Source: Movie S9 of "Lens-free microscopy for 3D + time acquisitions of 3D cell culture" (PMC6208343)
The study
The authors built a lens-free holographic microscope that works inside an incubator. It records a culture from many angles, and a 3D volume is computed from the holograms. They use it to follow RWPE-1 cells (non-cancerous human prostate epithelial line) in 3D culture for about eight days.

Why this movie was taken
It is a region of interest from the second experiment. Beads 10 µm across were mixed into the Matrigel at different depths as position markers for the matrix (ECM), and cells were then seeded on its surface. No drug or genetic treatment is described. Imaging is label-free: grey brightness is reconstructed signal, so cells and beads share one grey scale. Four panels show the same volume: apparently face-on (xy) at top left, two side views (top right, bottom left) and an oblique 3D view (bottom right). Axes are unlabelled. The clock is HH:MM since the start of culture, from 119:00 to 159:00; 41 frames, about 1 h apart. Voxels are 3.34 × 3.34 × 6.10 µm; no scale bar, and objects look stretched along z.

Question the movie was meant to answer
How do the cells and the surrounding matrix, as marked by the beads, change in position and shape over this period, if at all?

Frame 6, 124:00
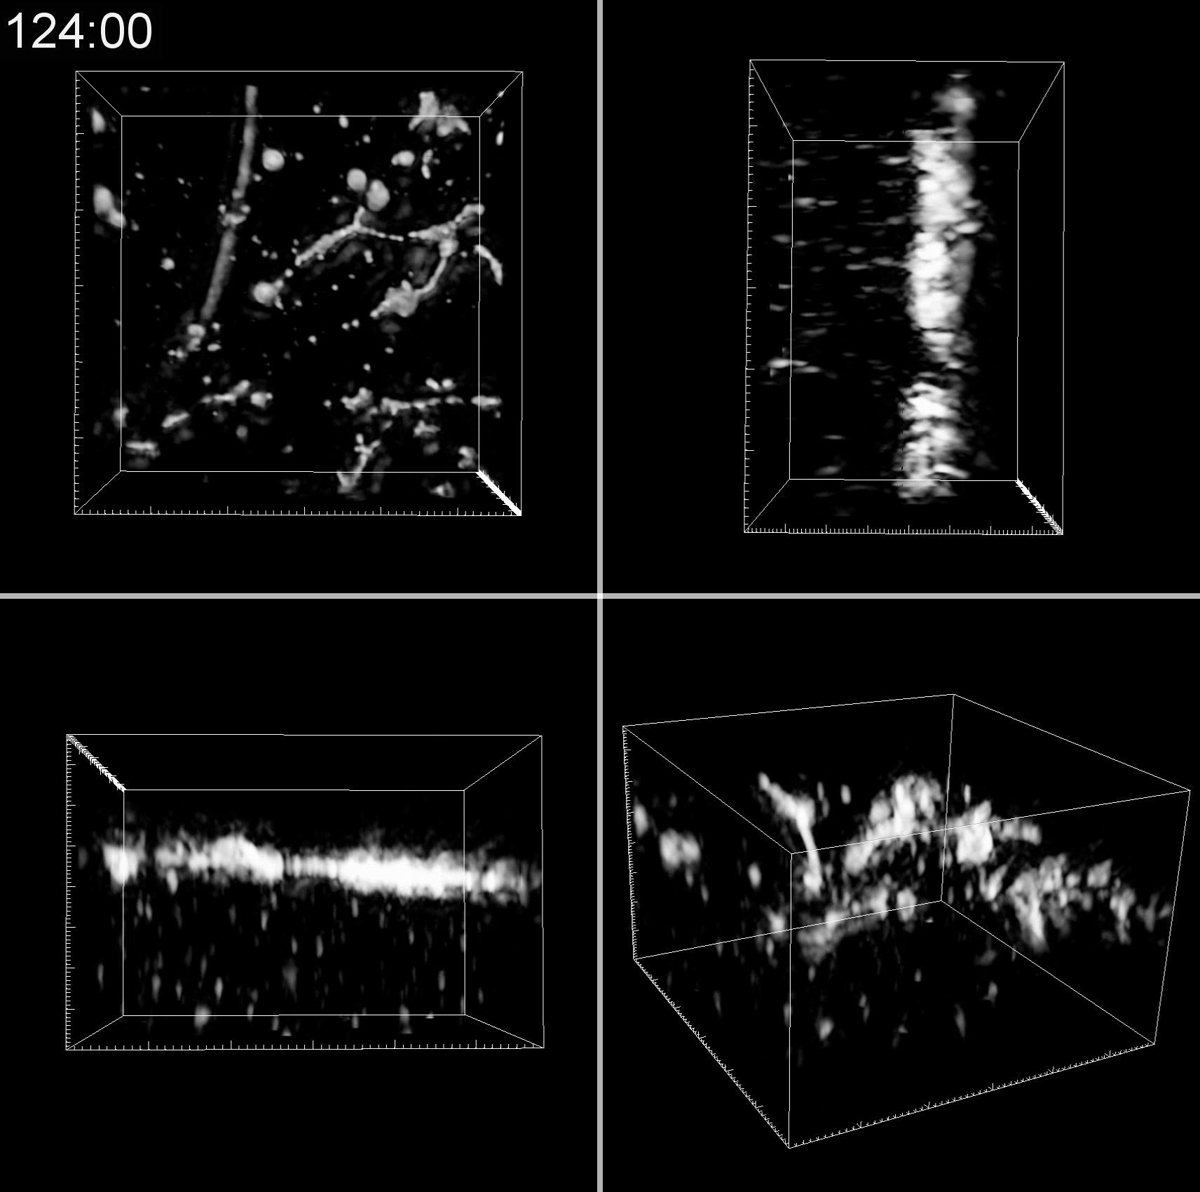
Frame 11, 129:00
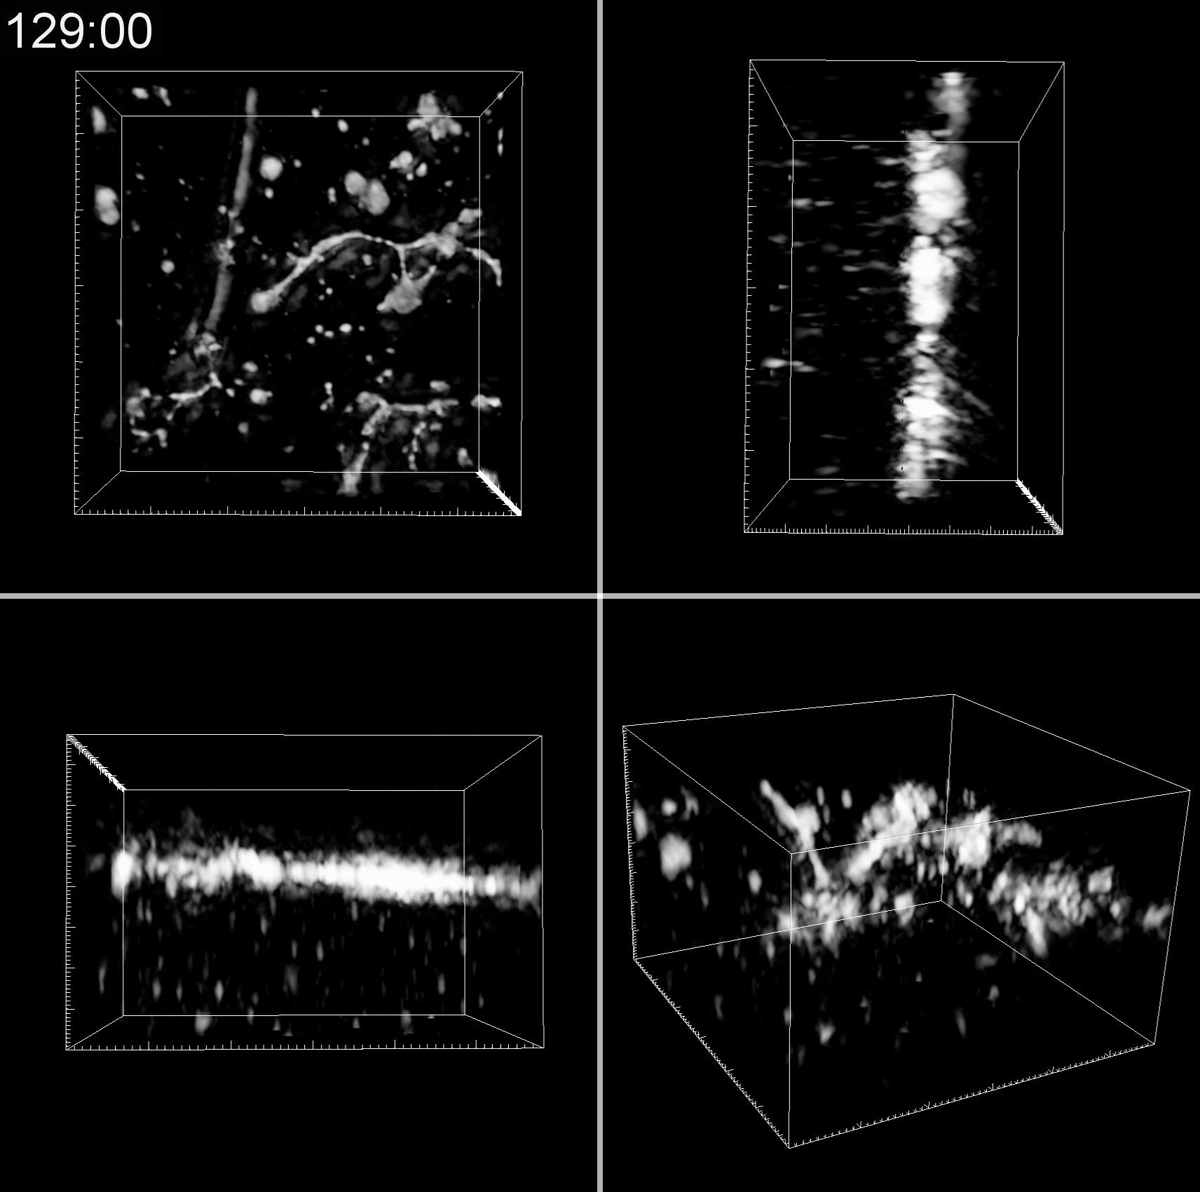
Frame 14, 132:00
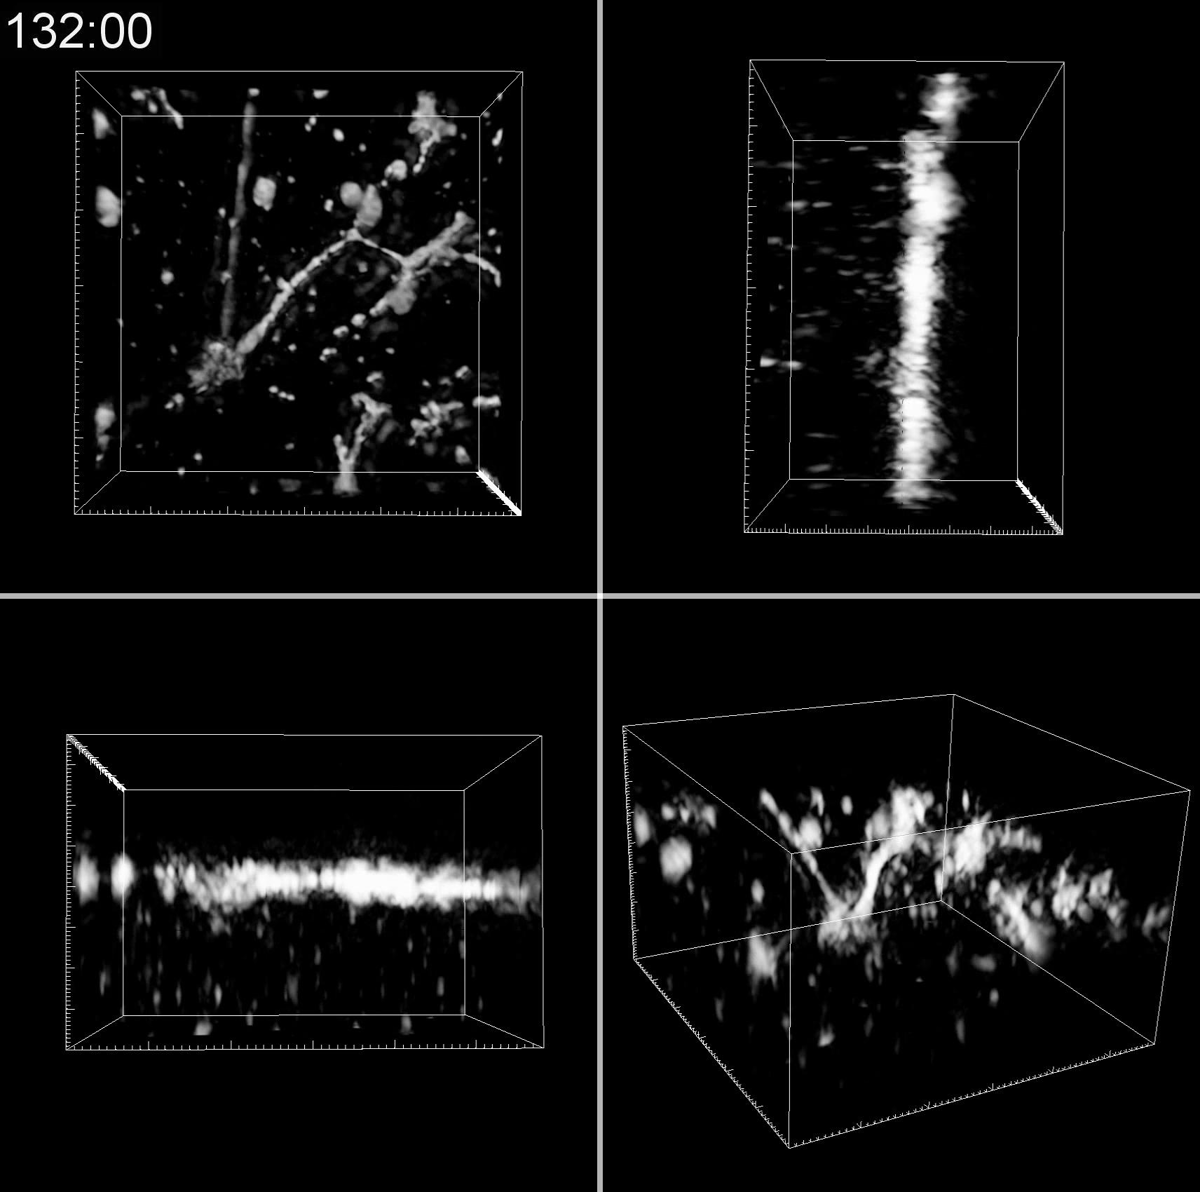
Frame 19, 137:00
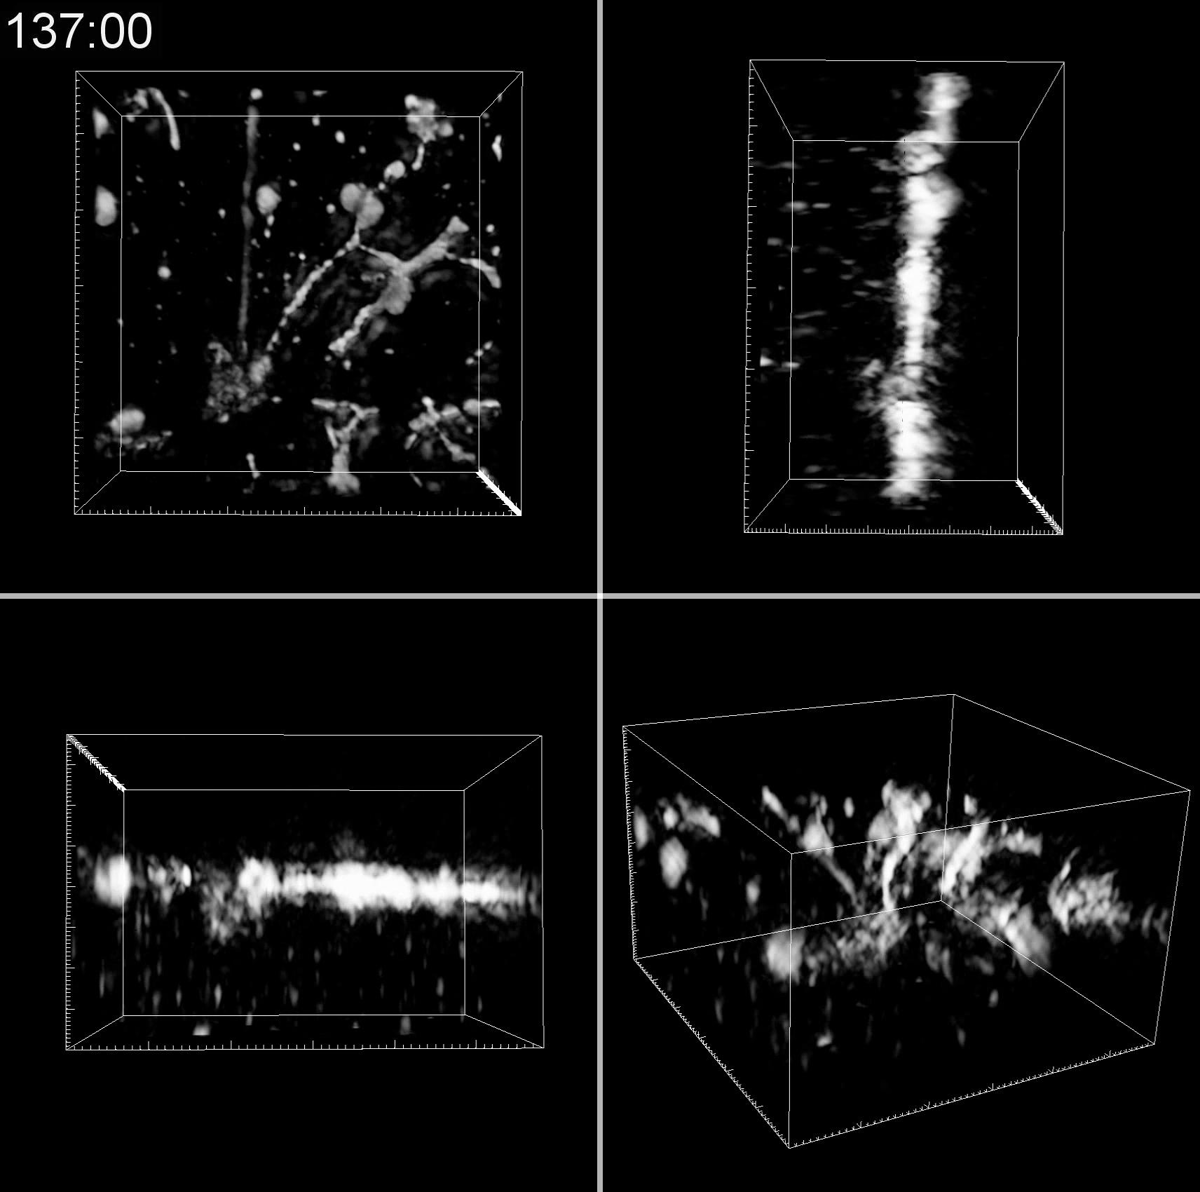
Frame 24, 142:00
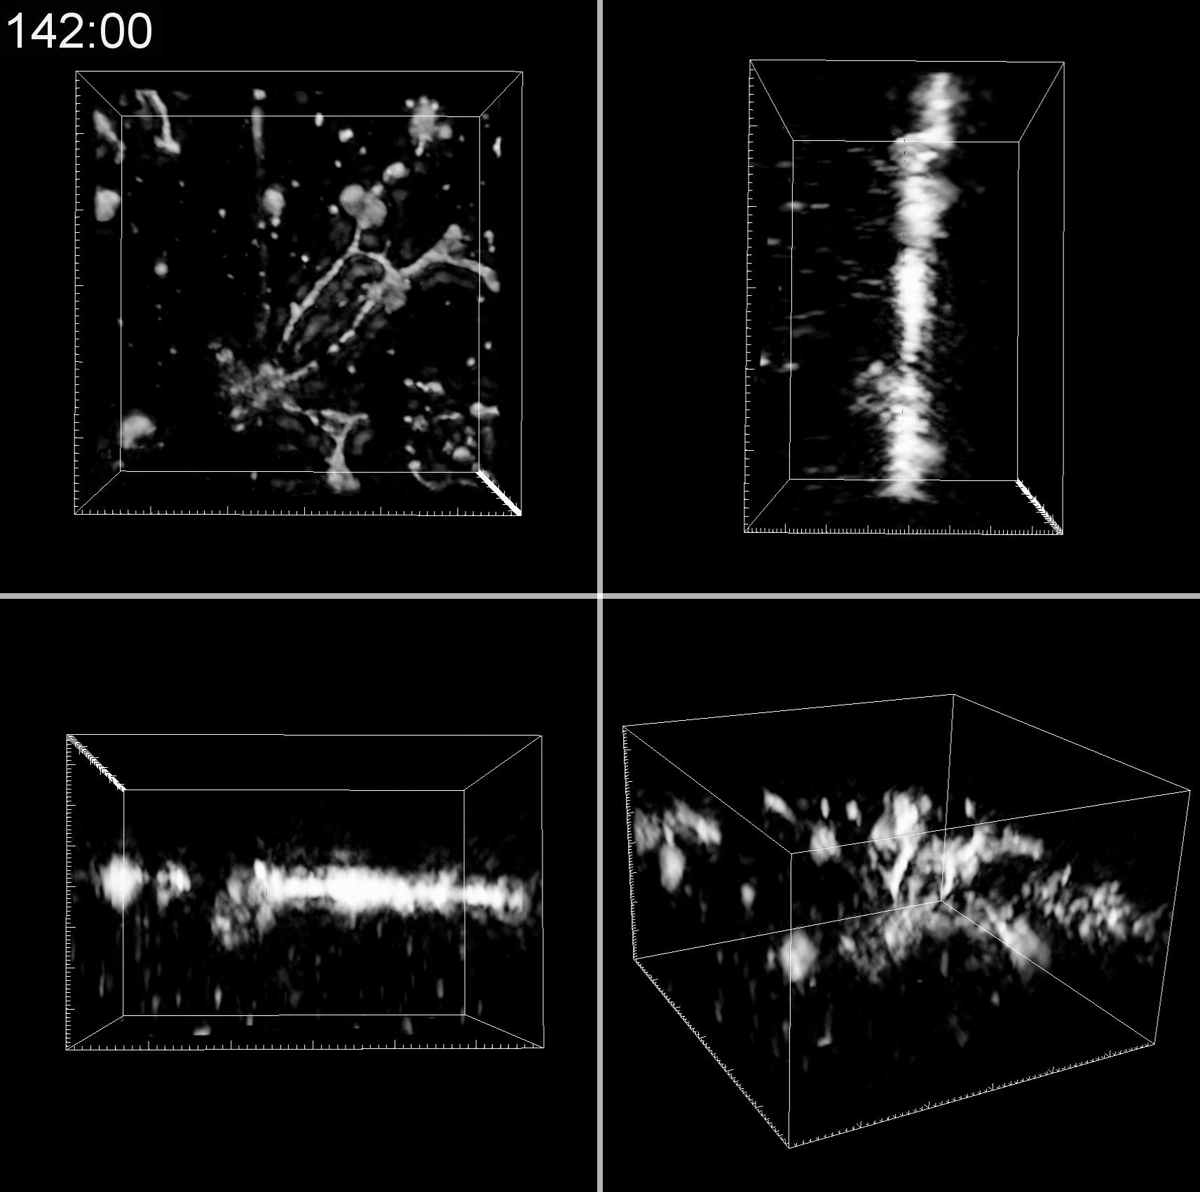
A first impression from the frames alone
Gel is pulled inward in a burst when two cell masses join. The frames show the curved cord's end cluster meeting the cells at the band's foot at about 131:00-132:00. Over the same hours, bodies with no visible link to it and deep specks move inward from several sides (tracked in the notes), then slow by about 136:00. Beads cannot crawl, so converging specks mean matrix deformation. The burst suggests that joining lets two masses contract as one mechanical unit, a threshold-like behaviour. The reverse order, with contraction bringing the masses together, is equally open.

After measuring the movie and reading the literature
Gel pulls inward before two cell masses touch
In one event in a gel culture of prostate cells, the gel moved toward a collapsing patch of cells in a burst of about four hours that peaked one to two hours before a neighbouring cord of cells visibly reached the patch, so this burst was not set off by that contact.

What is untested comes first. Nobody blocked contractility, frames are hourly, and depth is blurred to about 50 µm, so the order of events can be measured but the cause cannot. It is one event; S6 shows the same culture and is not a repeat.

The burst is real. Small bodies and beads followed in S9 and in the full-field movie S6 are nearly still until about 127 h, move inward fastest at 129-130 h, and have mostly slowed by 133-136 h. Without selecting for movement, 53 of 104 tracks near the hub moved in by more than 3 µm over 128-131 h and 10 moved out; earlier, over 119-122 h, it was 4 in and 6 out of 126. The far field was still, so this is not drift.

The first reader suggested that joining lets two masses contract as one, and listed the reverse order as equally open. For this event the reverse fits better. The gap between the cord tip and the foot of the pale band was 26-30 pixels at the end of the fastest hour and closed at 131-132 h. Half of the displacement was complete before 131 h in 136 of 148 moving tracks. Gel moved in from both sides, 10 of 11 tracks to the south-west and 22 of 22 to the north-east, around a centre near the foot. When two more strands reached the hub at 139-141 h there was no burst; the gel drifted slightly outward.

Several results limit this. A smaller inward pulse followed contact at 133-135 h. Near the hub the peak hour is uncertain. The cord tip outran typical gel, so it probably also extended actively. At a second site, the lower-right cluster, convergence was strongest during and after merging, with thin contacts beforehand. So pull before contact is seen at one of two sites and is no general rule. A row of cells below the foot reached it at about 129 h, and that different joining may have been the trigger. The pale band exists at time zero (Fig. 4a), so an old feature of the gel may steer the strain.

The paper already reports this traction, its range, the merging clusters and the idea that local deformation favours closing gaps, and dates the event to 136 h. What is left is a refinement: an earlier peak, the order against contact, partial recoil near the hub and two quiet later joins. Traction before connection is described in other cells. Ten-minute imaging over many joinings, with contractility blocked before contact, would settle cause.

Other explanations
(a) Cord contact triggers a joint contraction (first reader). Against: order above; and at 139-142 h, when two more strands reach the hub, only 6 of 90 tracks move in by >3 µm while 15 move out (median -0.47 µm). For: the lower-right cluster pulls hardest during and after merging, so joining could promote pulling elsewhere. About 10% for this event.
(b) A different joining triggers it: the row of cells below and left of the foot reaches it at about 129 h (seen by eye). Slight inward motion at 127-128 h comes earlier, but is small (0.5-0.6 µm/h). About 25% as a trigger; it can act within the favoured account.
(c) Passive failure or folding of the gel: the pale band is already there at t0 (Fig. 4a). Untested; about 10% as sole cause.
(d) Drift or reconstruction artefact: far beads still and both sides converge. Under 2%.

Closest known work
PMC6208343 (source, opened) is nearest: same event, traction and range, and the idea that local deformation helps close gaps. Left as new: the order and timing for this event, two-sided field, partial recoil, and no burst at two later joins.
PMC9424768 (opened, passages): airway smooth muscle cells on Matrigel plus collagen attract at a distance through actomyosin traction and build branches. Same idea of traction before connection; single cells of another type.
PMC4799373 (opened, passages): gap closure in fibroblast microtissue begins with contractility-driven whole-tissue deformation. Same order, other tissue and gel.
PMC11118126 and PMC11069407: search results only, not opened. Classic mammary acini work is remembered but two title searches did not retrieve it.

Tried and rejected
Whole-field drift (far beads still; the jump at 110-113 h is easily seen and was excluded). Burst set off by cord contact (order wrong). Isotropic pull (sectors differ in sign). A general rule that pull precedes joining (lower-right site disagrees). The ring nearest the hub was not interpreted because tracks are lost inside cells. Bead hue as depth: confounded by the tilted gel surface. Tip speed against neighbours in S9: contaminated by linking errors. S4 and S5 as repeats: cannot test the order. Correction to my first draft: S6 shell medians at 139-141 h run from -1.0 to +0.4 µm/h, not -0.4 to +0.4.

